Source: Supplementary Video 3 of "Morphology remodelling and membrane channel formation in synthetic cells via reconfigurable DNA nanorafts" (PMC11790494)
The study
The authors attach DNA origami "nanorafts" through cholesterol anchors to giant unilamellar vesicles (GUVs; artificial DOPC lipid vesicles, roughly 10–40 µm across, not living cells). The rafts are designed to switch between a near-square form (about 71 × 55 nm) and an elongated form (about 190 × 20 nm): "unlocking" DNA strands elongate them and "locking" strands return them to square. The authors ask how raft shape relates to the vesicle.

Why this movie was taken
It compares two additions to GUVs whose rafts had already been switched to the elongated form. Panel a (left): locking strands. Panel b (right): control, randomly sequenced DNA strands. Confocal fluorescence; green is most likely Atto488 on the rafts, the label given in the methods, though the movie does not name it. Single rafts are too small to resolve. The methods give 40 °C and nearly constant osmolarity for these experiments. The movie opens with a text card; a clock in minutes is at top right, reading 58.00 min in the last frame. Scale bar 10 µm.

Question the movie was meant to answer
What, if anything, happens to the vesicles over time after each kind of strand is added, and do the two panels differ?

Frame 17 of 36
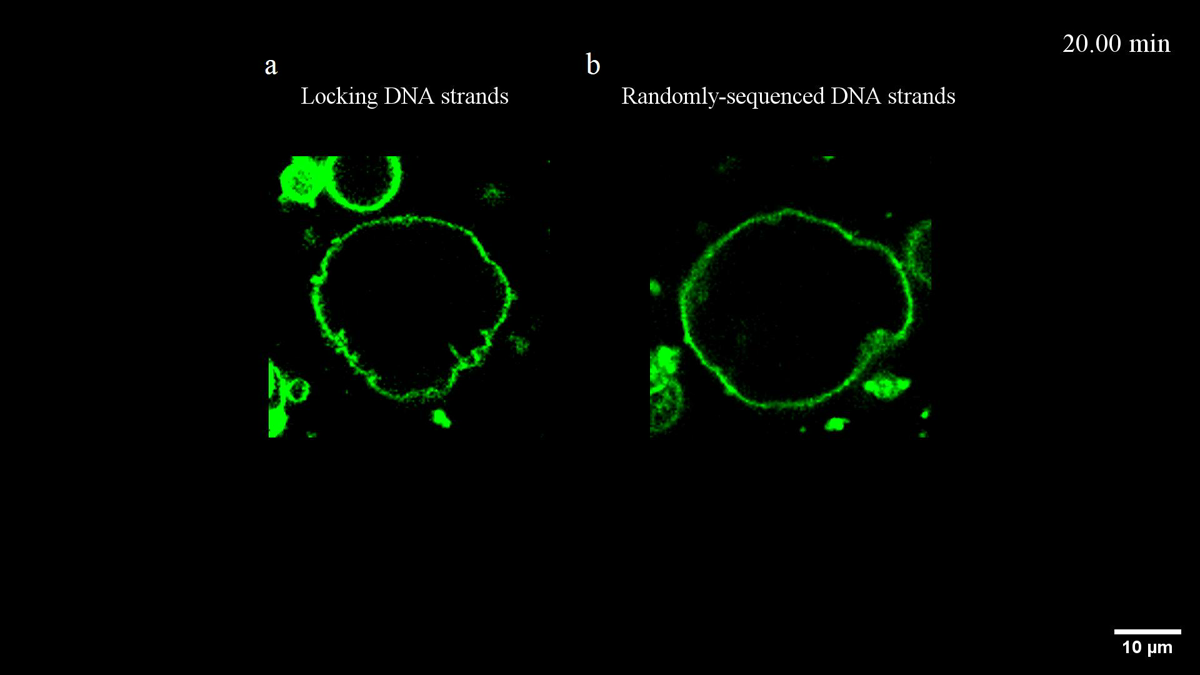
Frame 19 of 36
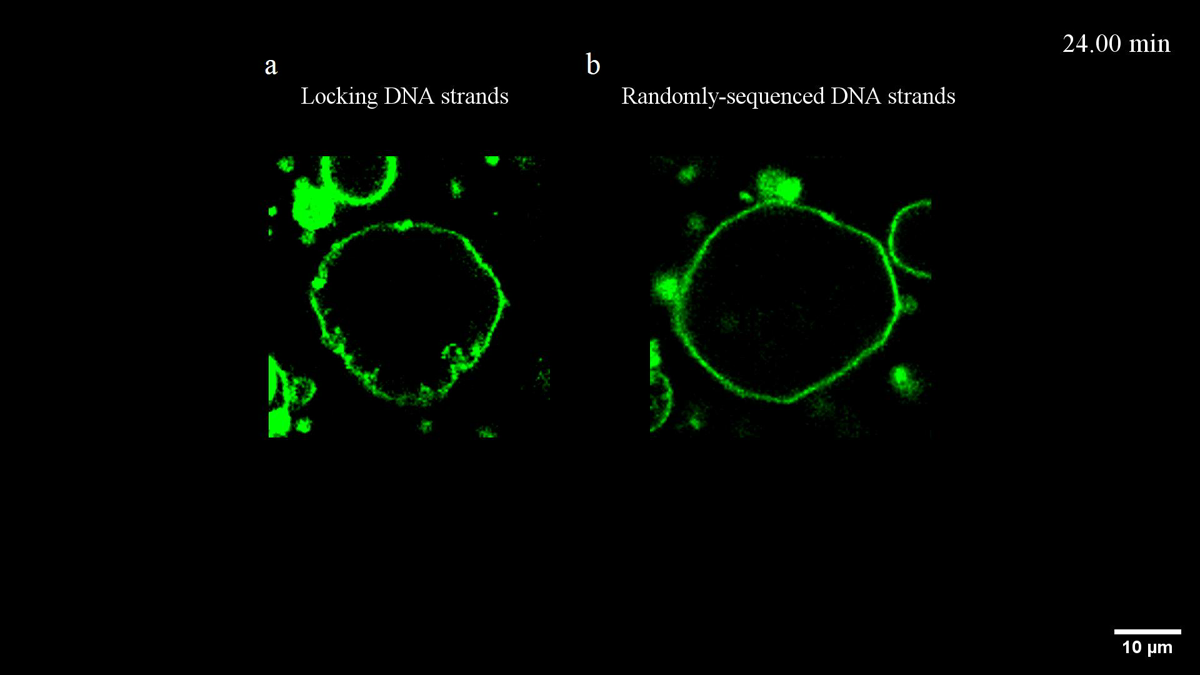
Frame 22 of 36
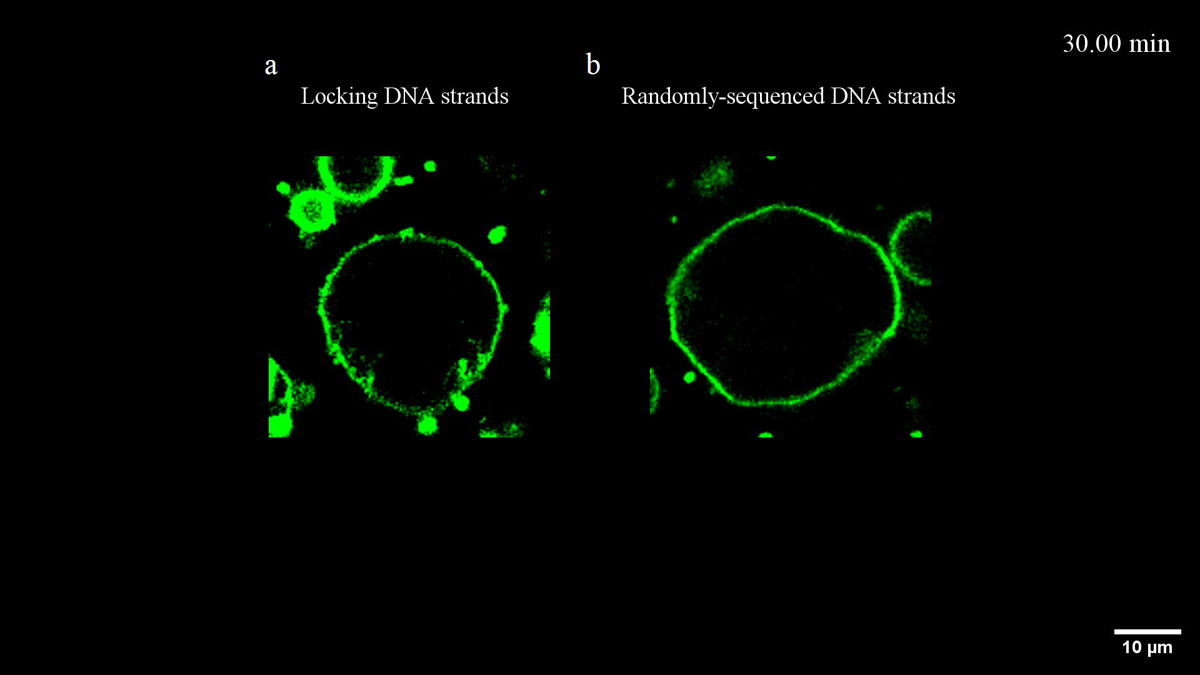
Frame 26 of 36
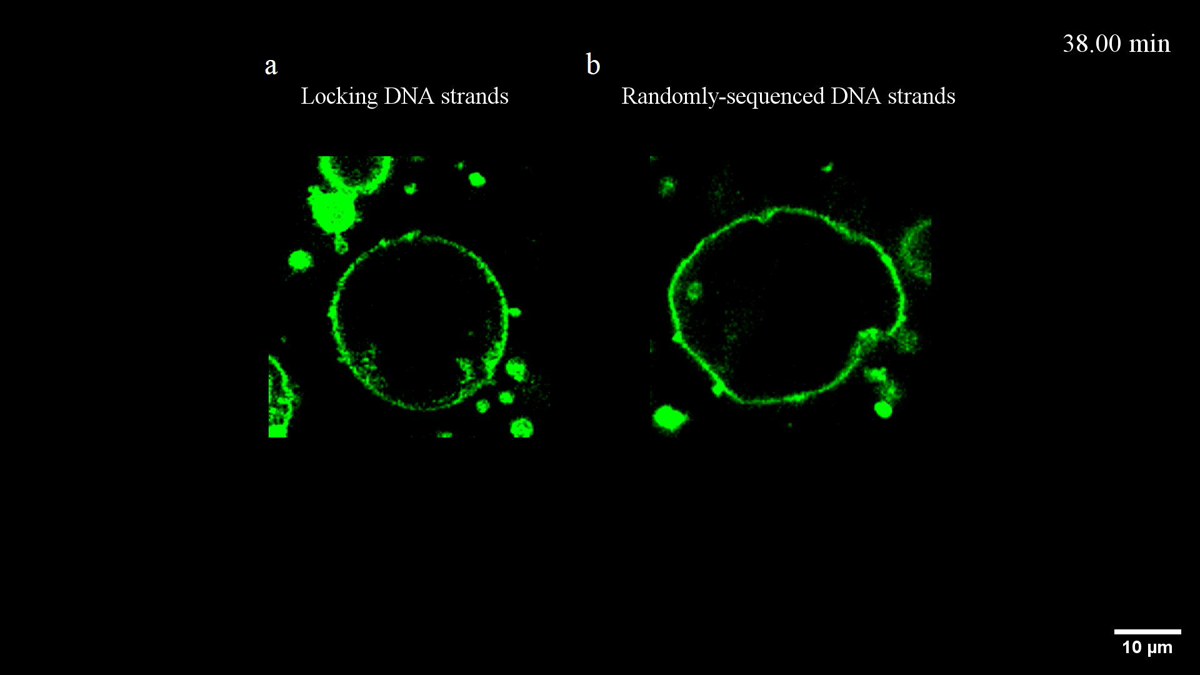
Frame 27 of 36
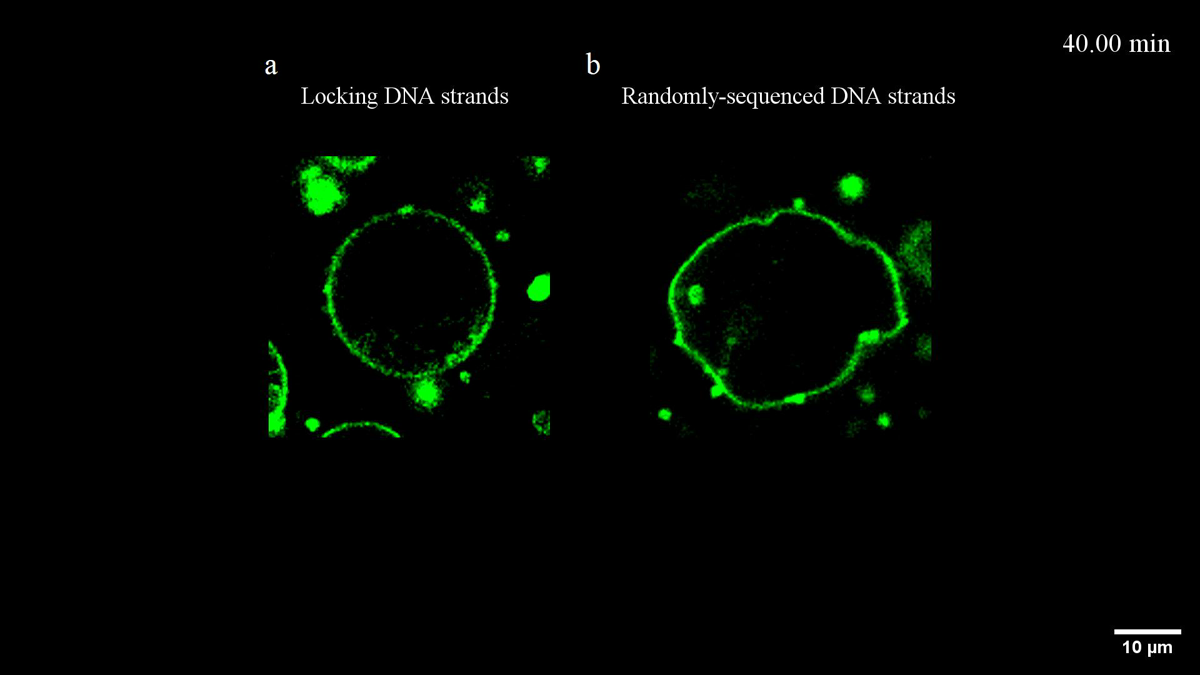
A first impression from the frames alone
Raft-bright rim spots stay at fixed positions for nearly 40 min. Seen: a small bright knob at the top of the rim and others on the two sides appear repeatedly from about 20 to 58 min at similar angular positions, including after the field shifts at 40 and 46 min. One side knob sits where an earlier blunt corner was. Known: small clusters on a fluid bilayer should diffuse and the vesicle can rotate, so fixed spots are not expected over this time. Inference: the raft layer may be jammed or gel-like, or the spots may be pinned defects or attachment points. If they are the same spots, they also limit how much the plane changed at 40 min and make the rounding more credible.

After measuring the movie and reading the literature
Bright raft spots stay put after vesicle rounds
On the one artificial vesicle filmed after its DNA rafts were told to switch back, four bright raft spots and the finer patchiness of the upper rim kept their places for about 18 minutes after it became round, though why they did so is untested.

What is missing comes first: mobility, lipid fluidity and raft state were not measured on this vesicle, so the cause is inferred, and there is one vesicle (1 of 1).

In the paper's account, elongated rafts jam and dent the vesicle; locking strands make them square and mobile again and the vesicle rounds. The first reader saw bright rim spots that seemed to stay put.

They do in the round stage. Without guidance, peaks recur within about 4 degrees from 40 to 58 min: top 10 of 10 frames, left 10 of 10, right 9 of 10, lower-left 8 of 10, across a field shift at 46 min. One pair drifts by about 2 degrees. The finer patchiness of the upper rim persists with knobs masked (r 0.76 between halves; other rotations reach 0.48), but this is not shown for the lower rim (0.44 against 0.60), and the smoothest stretches carry no visible frozen pattern.

The reader's full 38 minutes holds less well. Top and right knobs can be followed from 20 min. The left flank is crowded: one knob is lost, another moves about 10 degrees and is rarely seen later. During rounding, texture decorrelates within 16 min, so the layer was not rigid throughout.

The other movies help only partly. Elongated-raft rims persist in 2 of 3 vesicles, decaying in one of those two; one of the three is near noise. Of two square-raft vesicles, one has wandering features and the other a particle fixed for about 10 min. Fixed spots therefore do not mark the elongated state. The clearer contrast is strength: masked patchiness is 0.15-0.18 here and 0.03-0.06 in those two, with different display scaling.

My reading (45%) is that raft-rich patches from the elongated state had not dispersed here. Nearly as likely (40%) is a minority of pinned aggregates, buds or folds on an otherwise mobile layer. The paper's FRAP, about 0.165 um2/s for switched-back rafts, favours the second; persistent upper-rim texture favours the first. A complete gel is unlikely. The vesicle must also be kept from rotating: a free one should turn about 32 degrees in 18 min.

The source paper reports jamming before locking and mobility after it; I found no mention of persistent patches after locking in what I read, and its rounded-vesicle images are single time points. What is new is this one case. Fixed spots do make it unlikely that roundness after 40 min reflects changing planes or rotation; they say less about the jump at 40 min.

Separately, Video 1b's last seven frames copy its frames 8-14. A decisive test is FRAP on and beside the spots, with a lipid dye and FRET, on many vesicles.

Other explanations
(1) Pinned minority on a mobile raft layer, 40%: adherent small vesicles, buds, folds or aggregates fixed while free rafts diffuse. For: knobs protrude; a particle stayed put on a square-raft vesicle (1 of 2); FRAP plateaus of about 0.6-0.7 leave an immobile or bleached part (S19); the smoothest rim shows no frozen pattern. Against: upper-rim texture with knobs masked persists, and unconnected features on a fluid bilayer should drift apart, as two did on Video 1b (relative MSD 2.9-4.7 um2, frames 7-15; one is a diffuse patch, and steps correlate 0.41, so part is whole-vesicle rotation).
(2) Vesicle held by glass or neighbours: needed by both readings, not enough alone. A free one would rotate about 32 deg rms in 18 min (estimate). It does not fix spots in a fluid membrane.
(3) Complete gel shell, 10%: would freeze texture, but the slice shrank from 14.2 to 12.2 um and the texture rearranged while rounding, and FRAP disagrees.
(4) Different spots each frame, pixel grid, detector pattern or copied frames, <5%.

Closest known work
PMC11790494 (source, opened): nearest. Same system; jamming and near-zero raft diffusion for elongated rafts, mobility restored after locking by FRAP. Left as new: on the one filmed vesicle, features stay fixed for 18 min after rounding.
PMC13220298 (opened, passages only): DNA monomers form contiguous shells on vesicles. Same: connected DNA layer. Differs: designed sticky links; no switching back.
PMC5824810 (not opened, abstract): curved origami sculpts membranes; no switching back in the abstract.
PMC10214452 (not opened, abstract): origami reversibly stabilises lipid domains, not raft clusters.
PMC13329991 (not opened, abstract): anchor number and arrangement affect origami immobilisation on cells.

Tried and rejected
Rejected: detector pattern, pixel grid and copied main frames; knobs alone driving the correlation on the upper rim. Not established: persistence of lower-rim texture without knobs; an elongated-versus-square difference in persistence, because square-raft vesicles split 1 to 1 and Video 5 is near noise. Harsh mask: r fell to 0.09-0.22; judged over-strict because it deletes the texture itself, but reported. Videos 2, 4 and 6 give no usable raft time-lapse. No single-raft diffusion limit claimed: knobs are not single rafts and rafts may exchange at a fixed site.

